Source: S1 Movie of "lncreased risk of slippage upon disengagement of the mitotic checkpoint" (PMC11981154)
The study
The authors combine mathematical models with single-cell imaging of budding yeast in microfluidic chambers to study how cells leave a mitotic arrest caused by nocodazole, a drug that depolymerizes microtubules.

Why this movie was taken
It is one example cell from the drug washout experiment. A wild-type cell was arrested in G1 with alpha-factor, released into nocodazole, and the drug was removed 180 min later. Top row: REF (transmitted-light/phase image), Clb2-mCherry (orange; mitotic cyclin, whose loss reports APC/C-Cdc20 activity), Mad2-GFP (purple; checkpoint protein, whose localization reports checkpoint signalling) and Merge. Below, a plot is drawn over time from G1 release: Clb2 signal (orange, left axis) and Mad2 localization index (purple, right axis). Dotted vertical line, 'w/o': washout. Horizontal line, 'thr': index above which Mad2 counts as localized, set from G1 values. The axis runs to 300 min; frames appear to be about 10 min apart. Scale bar length is not stated.

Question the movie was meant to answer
How do Clb2 level and Mad2 localization change in this cell before and after washout, and how are they related in time?

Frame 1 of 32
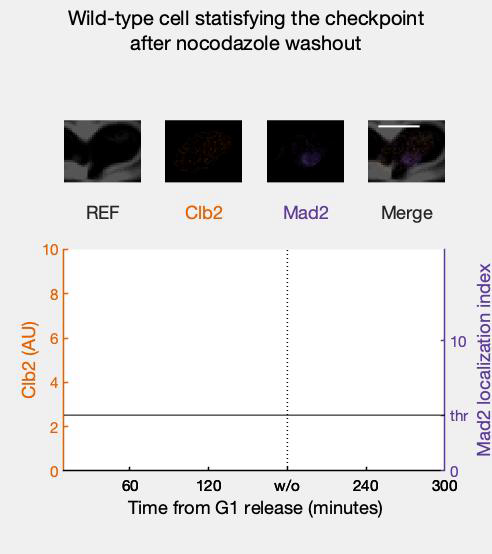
The cell has only just been released from its alpha-factor block and is still in a low-Clb2, G1-like state. Clb2-mCherry is barely above background, as expected while APC/C-Cdh1 destroys the cyclin and its gene is largely silent. Mad2-GFP fills a faint rounded patch rather than one compact spot. That patch is probably the nucleus: in other yeast work, Mad2 lies along the nuclear envelope throughout the cycle and also diffuses in the nucleoplasm and cytoplasm [PMC6602339], though no distinct rim is resolved here. The cell tapers to a point that fits a mating projection left by the pheromone, and the patch lies near the base of this taper, although neighbours crowd the outline. The plot has no trace yet, so the index cannot be read.

Normally, microtubules capture the kinetochores, and APC/C-Cdc20 then triggers destruction of securin and Clb2, allowing anaphase and mitotic exit. Kinetochores without microtubules recruit Mad1-Mad2, which converts soluble Mad2 into a form that binds Cdc20; the resulting mitotic checkpoint complex holds APC/C-Cdc20 in check. Nocodazole should leave kinetochores unattached once the cell reaches mitosis, so Mad2 should cluster and Clb2 stay high. Washout at 180 min lets microtubules regrow, testing whether Mad2 leaves the kinetochores before Clb2 falls, as checkpoint satisfaction predicts, or whether Clb2 falls while Mad2 is still localized, as in slippage.

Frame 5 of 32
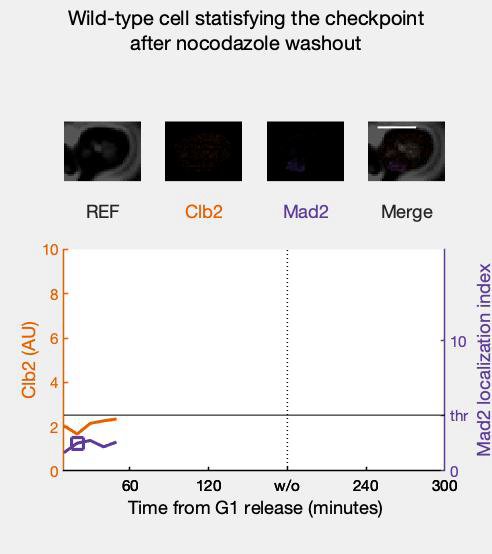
The cell is about 50 min past release and still in a low-Clb2, checkpoint-silent state, most likely somewhere between late G1 and S phase, although no clear bud shows its position in the cycle. Clb2 dips and then creeps up to about 2.3, barely above its starting value of 2. This could be the first accumulation as Cln- and Clb5-Cdk activity shuts off Cdh1, but it is too small to be sure. Mad2 remains a diffuse patch, now close to the cell edge, with an index near 2, about half the threshold. The patch fades to roughly half its starting brightness without condensing, which could be the nucleus drifting out of focus.

Nocodazole alone is therefore not yet enough to cluster Mad2. In other yeast work, recruiting Mad1-Mad2 needs kinetochores phosphorylated by Mps1 [PMC4978906], with mitotic Cdk1 probably contributing; this cell seems to lack those conditions so far.

The cell body has rounded but keeps its taper on one side, as a projection fixed in the cell wall should, and the Mad2 patch stays beside its base.

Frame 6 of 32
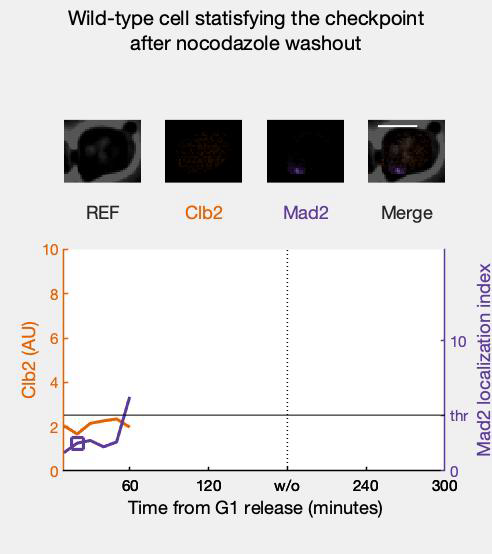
The cell is switching its checkpoint on: within about 10 min Mad2 gathers from a diffuse patch into a small bright spot at the same site near the cell edge, and its index jumps from about 2 to 5.7, above the threshold of roughly 4.3. The spot is probably a cluster of kinetochores that nocodazole has left without microtubules, now recruiting Mad1-Mad2 through Mps1 phosphorylation. One time point cannot yet establish lasting recruitment.

Clb2 has not risen with it, falling back to about 2.0, so the earlier creep to 2.3 was probably fluctuation rather than accumulation. Mad2 therefore clusters before any clear Clb2 build-up, suggesting that recruitment does not need high Clb2; Clb5-Cdk1 or other kinases may suffice. With so little Clb2 to protect, the movie does not yet show that APC/C-Cdc20 is restrained.

A small round body now lies against the cell. It could be a new bud, which would fit S phase or later, but it could also be a neighbour.

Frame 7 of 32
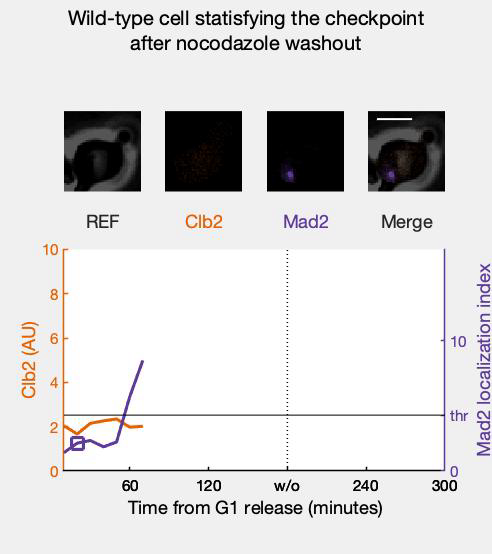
The kinetochores keep recruiting Mad2, so the checkpoint is strengthening. The spot persists and becomes brighter and more compact at the far side of the cell, and its index climbs from about 5.7 to 8.4, twice the threshold. A second rising point makes a one-frame fluctuation unlikely. A plausible cause is that more kinetochores, or more Mad1-Mad2 per kinetochore, have joined the cluster as microtubules fail to capture them. The fainter signal around it is probably Mad2 still free in the nucleus.

Clb2 stays flat near 2.0, so Mad2 recruitment now clearly leads cyclin build-up. CLB2 transcription is probably still low or Cdh1 still active; the movie cannot separate these.

The small round body is probably a bud: it stays in place, and faint Clb2-channel signal now extends from the cell toward it. The Mad2 spot lies opposite it, which would fit a nucleus that has no microtubules to draw it toward the bud neck.

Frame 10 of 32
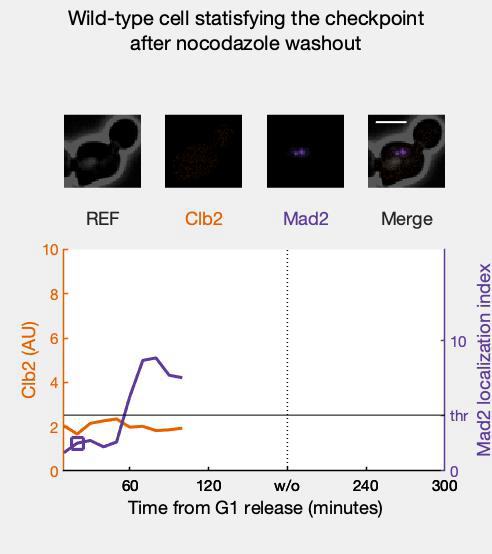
The cell is growing its daughter while its checkpoint signal stays on. The small round body enlarges steadily and remains joined to the mother at a narrow neck, so it is a bud, and the cell has passed Start. Mad2 recruitment has levelled off: the index peaks near 8.7 at 80 min and eases to about 7.2, still well above threshold. This small decline does not indicate checkpoint satisfaction, as nocodazole is still present.

Mad2 now forms two close spots in the mother, probably kinetochore groups scattered within one nucleus after losing their microtubule tether to the spindle poles. Changes in focus could also split the cluster. Nothing suggests anaphase.

The Mad2 cluster has moved to the mother's bud-facing half, so its earlier position opposite the bud was not stable; the nucleus probably drifts or is pushed by other organelles.

Clb2 remains near 1.9. Its faint signal fills mother and bud without nuclear enrichment, so much of it may be autofluorescence. Mad2 has now led any clear Clb2 rise by at least 40 min.

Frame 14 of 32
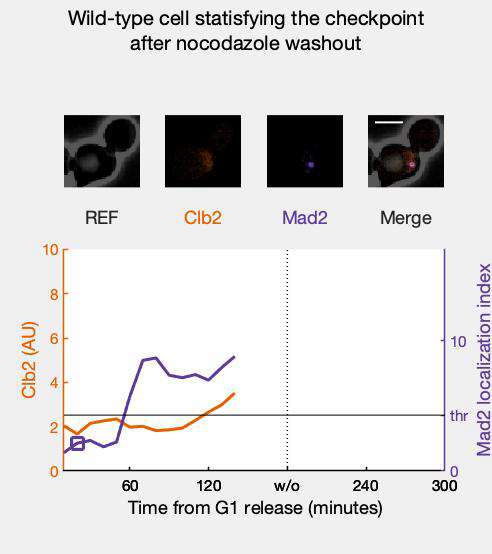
The cell is now building up mitotic cyclin behind an active checkpoint, so it is moving into mitosis. Clb2 climbs steadily from about 1.9 at 100 min to 3.5 at 140 min, and its signal now concentrates around the Mad2 spot. This is probably the nucleus, pressed against the mother's bud-facing side by a large round body that looks like a vacuole. Such enrichment makes this real cyclin rather than autofluorescence. CLB2 transcription has probably risen, with Cdh1 now off; Mad2 at the kinetochores would help by keeping APC/C-Cdc20 inhibited, though the rise alone cannot separate synthesis from protection.

The two Mad2 spots have come together into one, and the index, flat near 7 until 120 min, returns to about 8.7. Growing Clb2-Cdk1 activity could be strengthening recruitment, but tighter clustering would also raise the index.

Mad2 led the Clb2 rise by roughly 50 min; slow mCherry maturation may exaggerate that lag. The nucleus shows no sign of dividing.

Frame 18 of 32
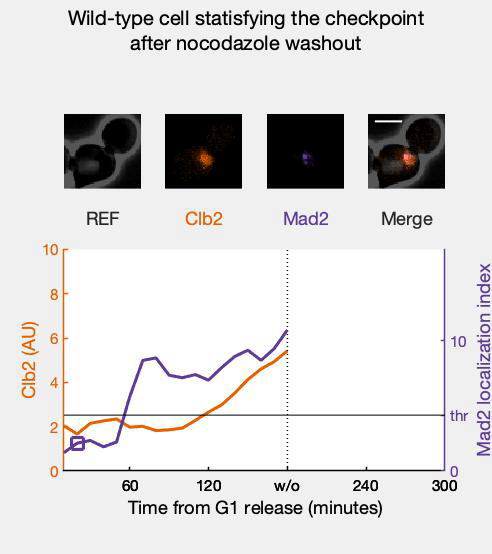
The cell reaches washout in a firm mitotic arrest. Clb2 rises almost steadily, from about 3.5 to 5.4 in 40 min, and fills a compact region of the mother beside the neck, probably the single undivided nucleus, while the bud stays dim. Synthesis therefore outpaces destruction, as expected if the mitotic checkpoint complex restrains APC/C-Cdc20. A net rise does not prove that destruction is zero, and Clb2 has not reached a plateau.

Mad2 stays recruited and its index, after a brief dip, reaches about 10.7, its highest so far. The Mad2 spots separate at 170 min and regroup at 180 min, all within the Clb2-rich area, which fits untethered kinetochores shifting inside one nucleus rather than anaphase. The index was already rising while they were apart, so tighter clustering alone is a weaker explanation; rising Clb2-Cdk1 may be boosting recruitment.

This is the pre-washout baseline: both signals are high and neither has begun to fall.

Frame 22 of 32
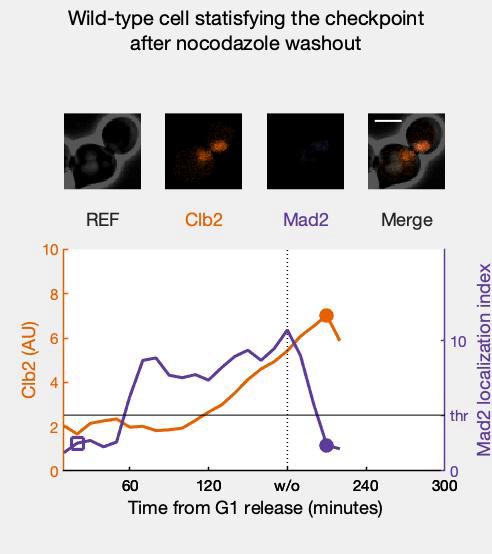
The cell is leaving its arrest in the order expected of checkpoint satisfaction rather than slippage. Within 10 min of washout the Mad2 index begins to fall, probably because regrowing microtubules, which are not imaged, capture kinetochores and Mad1-Mad2 is released. It drops from 10.7 at 180 min to about 5 at 200 min, still just above threshold, and to 1.9 at 210 min, its G1 level, as the spot fades into diffuse signal.

Clb2 keeps rising to about 7.0 at 210 min, then falls to 5.9 at 220 min. Mad2 thus delocalizes before net Clb2 loss, consistent with residual checkpoint complex having to disassemble before APC/C-Cdc20 outpaces synthesis; slow mCherry maturation could also delay the visible fall.

Until 200 min Clb2 fills one mass in the mother; at 210 and 220 min it fills two similar masses pressed against either side of the neck, each with faint Mad2. The nucleus has probably been pulled into the neck, itself a hint that microtubules are back: in other yeast work, microtubules draw chromatin across the neck even before anaphase, and nocodazole stops this [PMC5365125]. The masses move no further apart between 210 and 220 min, so a nucleus spanning the neck and early anaphase both remain possible.

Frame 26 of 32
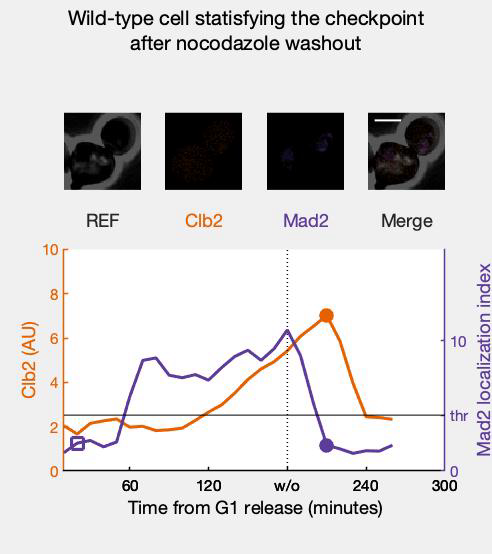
The cell pulls its two nuclei apart and destroys its mitotic cyclin, so it is going through anaphase and out of mitosis. Between 220 and 230 min the Clb2 and Mad2 signals leave the neck: one patch moves to the far side of the daughter and a fainter one deep into the mother, and the distance between them more than doubles. This is the jump expected of spindle elongation, and two separate dim Mad2 patches, probably the two nuclei, persist afterwards. By 260 min they lie about a quarter closer, which would fit the spindle disassembling, the step that follows elongation in other yeast work [PMC5978319].

Clb2 falls fastest as the nuclei separate, from 5.9 at 220 min to 4.0 at 230 and 2.5 at 240, then flattens near 2.4, close to the G1 reading, so most of what remains may be autofluorescence. Measured above that background, the fraction lost per 10 min increases as the fall proceeds. This would fit Cdh1 joining Cdc20 once Cdc14 is released, but continuing relief of Cdc20 could also explain it.

Mad2 stays far below threshold (about 1.3 to 2.0) throughout, so the checkpoint does not re-engage. Mother and daughter still touch, so cytokinesis cannot be judged.

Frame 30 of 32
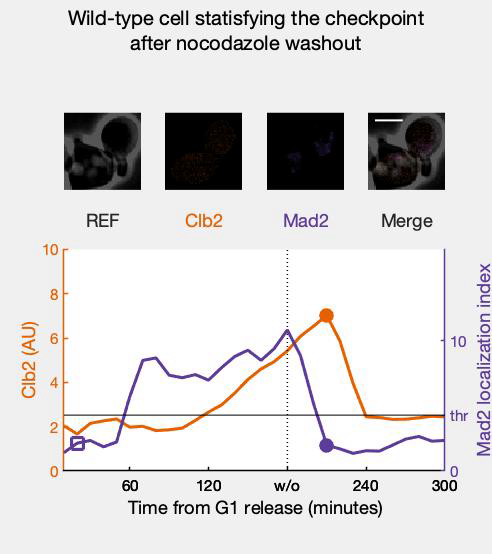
Mother and daughter have settled into a low-Clb2, checkpoint-silent state, so mitotic exit holds. Clb2 stays near 2.3 to 2.5 through 300 min and its faint signal spreads evenly through both cells, as expected if Cdh1 keeps the cyclin low and new CLB2 transcription has not begun. Mad2 remains in two separate diffuse patches, probably the two daughter nuclei. They drift closer together, toward the middle of each cell, after 270 min, as nuclei might once no spindle holds them apart. The Mad2 index drifts up to about 2.6 at 280 min, slightly above its early G1 range, as both patches brighten together, then eases to 2.3. That is far below threshold and forms no lasting spot, so it is not renewed kinetochore recruitment.

A small body appears beside the old neck by about 280 to 290 min and remains there. It could be a new bud, since haploid yeast usually bud next to the previous site; that would mean one cell has passed Start again. A neighbour moving in is not excluded.

Across the movie, Mad2 falls below threshold before net Clb2 loss begins, the order expected for checkpoint satisfaction.

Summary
The mitotic checkpoint delays exit while kinetochores lack microtubules: they recruit Mad2, which helps form the complex that inhibits APC/C-Cdc20 and so protects Clb2. This cell left G1 with low Clb2 and diffuse Mad2. Between 50 and 60 min, Mad2 gathered into a spot, probably at unattached kinetochores, as a bud emerged. Clb2 stayed near 2 until about 100 min, then climbed to 5.4 at 180 min around the Mad2 spot, probably in one undivided nucleus. After washout, Mad2 dispersed, presumably as microtubules regrew and captured kinetochores; its index fell from 10.7 to 1.9 by 210 min. Clb2 rose to 7.0 at 210 min, when it filled two masses pressed against the neck, either a nucleus spanning it or early anaphase. The nuclei moved clearly apart between 220 and 230 min, as in anaphase spindle elongation, while Clb2 fell fastest; it reached 2.5 by 240 min, consistent with APC/C activation and mitotic exit. Mother and daughter kept low Clb2 and diffuse Mad2 to 300 min.

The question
The movie answers this clearly for timing in this one cell. Before washout, Mad2 stays above threshold from 60 min, and Clb2 rises from about 100 min (frames 6-18). Afterwards, Mad2 falls from the first 10 min and crosses threshold between 200 and 210 min; net Clb2 loss appears between 210 and 220 min and ends near 240 min (frames 19-24). Mad2 therefore delocalizes first, by roughly 10 min at this sampling, as expected for satisfaction rather than slippage. The study's companion movie of an adapting (slipping) cell gives the contrast: its Clb2 also peaks at 210 min, but its Mad2 index is then still near 12 and reaches threshold only near 250 min, after most Clb2 has gone. Mechanism is answered only partly: microtubules and attachment are not imaged, and Clb2 reports net synthesis and destruction.

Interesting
1. Mad2 clusters about 50 min before Clb2 rises, and the adapting cell shows the same order. Kinetochores may signal under Clb5-Cdk1 or other kinases, before the cell has much Clb2 to protect. The order is clear; the cause is uncertain. Test: repeat in *clb5Δ* cells or with acute Mps1 inhibition, with a kinetochore marker and a faster-maturing Clb2 tag.

2. The Mad2 index climbs again, from about 7 to 10.7 (120-180 min), while Clb2 rises; the adapting cell repeats this, from about 8 to 15. Clb2-Cdk1 may strengthen recruitment, though kinetochore clustering or Mad2 synthesis could contribute, and the spot itself, near the display limit, does not visibly brighten. Confidence is low. Test: inhibit analogue-sensitive Cdk1 during arrest and measure Mad2 per kinetochore.

3. Clb2 occupies mother and bud at its 210 min peak, but the two masses separate widely only between 220 and 230 min. The nucleus may first be pulled across the neck by regrown microtubules, as in yeast arrested before anaphase [PMC5365125], or APC/C-Cdc20 may already have destroyed enough securin for early anaphase while Clb2 remains high. Confidence is low on which. Test: image securin, Clb2, spindle poles and histone every 1-2 min after washout.

